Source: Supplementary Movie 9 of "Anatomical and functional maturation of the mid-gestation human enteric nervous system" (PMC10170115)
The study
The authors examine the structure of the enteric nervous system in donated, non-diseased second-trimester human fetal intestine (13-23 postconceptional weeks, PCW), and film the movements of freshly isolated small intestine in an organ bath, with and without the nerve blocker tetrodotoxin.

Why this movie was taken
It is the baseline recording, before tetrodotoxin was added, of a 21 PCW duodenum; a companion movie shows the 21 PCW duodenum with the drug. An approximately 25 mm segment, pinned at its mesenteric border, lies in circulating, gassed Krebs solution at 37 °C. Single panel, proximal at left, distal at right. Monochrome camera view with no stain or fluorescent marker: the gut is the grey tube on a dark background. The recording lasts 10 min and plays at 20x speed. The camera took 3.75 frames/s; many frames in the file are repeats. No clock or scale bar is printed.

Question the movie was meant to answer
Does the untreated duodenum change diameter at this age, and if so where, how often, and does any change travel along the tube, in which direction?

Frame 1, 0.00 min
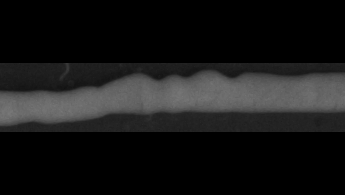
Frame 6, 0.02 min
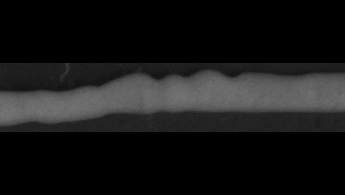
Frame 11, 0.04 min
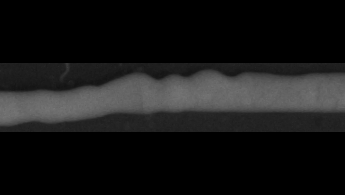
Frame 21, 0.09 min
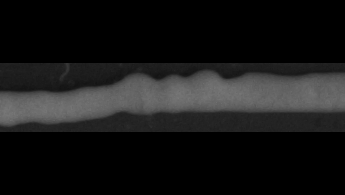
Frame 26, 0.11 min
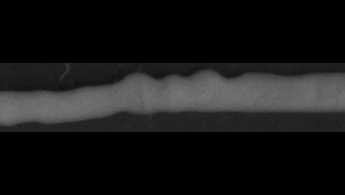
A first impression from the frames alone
The same wall switches between a small ripple every ~6 s and deep ring contractions every ~13 s. Seen: at the kymograph site the free border ripples about every 0.1 min in the first two minutes and again near 7.1-7.5 min. Deeper notches about 0.2 min apart dominate near 6.1-6.8 and 8.9-9.5 min. The earlier notes add weak beats midway between strong ones in the distal ring, and a ring close to one contraction per ~6 s after 9.5 min. Inference: one pacemaker of about 6 s with alternate-cycle recruitment of circular muscle (2:1 response or strong-weak alternation) fits better than two unrelated rhythms. Known: in mature gut, slow waves below threshold need not trigger visible contraction. The alternative is that the ripple is only sideways displacement and just the ~13 s rhythm is contraction.

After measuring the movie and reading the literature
Fetal gut rings may skip alternate beats
In one 21-week human fetal duodenum, rings of gut wall squeeze mostly every 13 seconds, about twice the 6-second period at which the whole tube sways, and a few rings change to the faster rhythm, but whether the muscle is truly answering every second beat of one pacemaker is not settled.

The decisive tests, electrical recording of slow waves and a pump or gas log, cannot be run here, and the phase-lock test is mixed. Among five ring trains in this movie, four keep phase (R at least 0.9) with some reference region, but two of them have only four contractions; in the drug movie one of five does. Only two of nine permutation comparisons reach 0.05, uncorrected. One gut-wide clock is rejected.

What is seen is two rhythms. The small ripple is the tube swaying sideways: both borders move together and diameter hardly changes. A bath speck stays still. The proximal gut sways at 9.81 and the distal gut at 9.39 cycles/min. The notches are true rings, usually 12-13 s apart, so the reader's single line mixes sway with contraction.

Regular 13 s trains fill 24-40 of 67 column windows here and 51-53 of 67 with tetrodotoxin, but 0-2 of 78-81 in the 21-week jejunum, the 14-week duodenum and the drug-treated 18-week duodenum. This is the firmest finding, and it does not need nerve action potentials. Windows overlap, so they are not independent rings, and both duodenum movies count as one specimen.

Switching is weaker. With no ratio assumed, 4 of 5 rate changes here and 8 of 12 with the drug are near twofold, against 4 of 20 in the 14-week duodenum; the jejunum and 18-week movie give 3 of 5 each. Which switches appear depends on the threshold. A good example at columns 98-110 goes from 12.8 to 6.4 s at 9.5 min, but passes the ratio-free search only at the lowest threshold.

Alternate-beat response to a local muscle pacemaker is my leading reading, at 45%. Doubled ring rates sit near local tube rates and both fall together in the drug movie. Against it are drift, a slip of about 2.5 cycles, no three-beat peak and no consistent hidden mid-beat. Two loosely coupled oscillators remain at 30%. Neighbours squeezing in turn (4 of 11 pairs near half a cycle) may partly be passive bulging.

The paper's Fig 2c shows the drug checkerboard and Fig 2d one rate per sample; the passages read describe no factor of two. Published mouse work has myogenic segmentation and wave drop-out. The original segmentation paper could not be read. What is left is a human fetal example, one specimen, cause untested.

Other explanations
1. Two loosely coupled muscle oscillators, slow ~13 s and fast ~6-7 s: 30%. For: drift, no three-beat peak, non-integer slip, no clear mid-beat. Against: the slow and fast rates fall together in Movie 10, and fast ring trains exist.
2. Only the ~13 s rhythm is ring contraction and the ripple is separate, for example pendular longitudinal movement or the summed pull of rings in opposite phase: 20%. For: true at the named site. Against: 10-16 of 67 windows carry fast diameter trains, though some may be neighbouring rings sampled by one window.
3. Pump, bubbles, camera or aliasing: 5%. For: never excluded by a pump or gas record. Against: still speck, two rates along one gut, and the supplied all-frame kymograph also shows ~6 s.
4. Passive bulging adds to antiphase neighbours (r=-0.86 to -0.93 in Movie 10). It is a contributor, not a full rival.

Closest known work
Nearest opened: PMC3989585 (passages), on segmentation in which slow-wave amplitude is modulated by a second low-frequency myogenic rhythm. Same: stationary rhythmic rings, nerve-independent component. Differs: low component is minute-scale clusters, not half-rate.
PMC7494877 (passages): mouse intestine in lidocaine, waves drop out at borders between frequency domains. Same: domains, myogenic drop-out. Differs: not a sustained two-beat mode.
PMC7817771 (passages): mouse inhibitory patches with 7-15 s period; similar period, but attributed to inhibitory, nitric-oxide-related activity, whereas the rings here persist in TTX.
PMC11363105 (passages): E18.5 mouse duodenum alternates fast and slow epochs; TTX abolishes that.
PMC4740389 (passages): slow waves refractory for half a cycle, a possible basis for alternate-beat block.
PMC4885742, the original segmentation paper: NOT read.
Left as new: sustained ~13 s rings near twice the local ripple period in a human fetal duodenum, with and without TTX, from one age and segment. Skipped slow waves are established knowledge.

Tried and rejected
Withdrawn from my first draft: the TTX site 268-285 as a one-step switch. Its 7.1 s train ended with 12.8 and 8.5 s, then a 40.5 s gap, before 13.9 s began. Also withdrawn: a clean one-step claim for the distal ring, which drifts and shows only one listed slow interval before the fast ones.
Rejected: gut-wide strict 2:1 lock; random failure of beats (no 19 s peak); ripple as local contraction at the kymograph site; camera shake; consistent weak mid-beats; checkerboard alone as proof. The ratio-constrained switch search selects for two by design, so a check repeated it without a ratio. Fixed-band spectral values at band edges were ignored. Not runnable: slow-wave recording, pump timing.

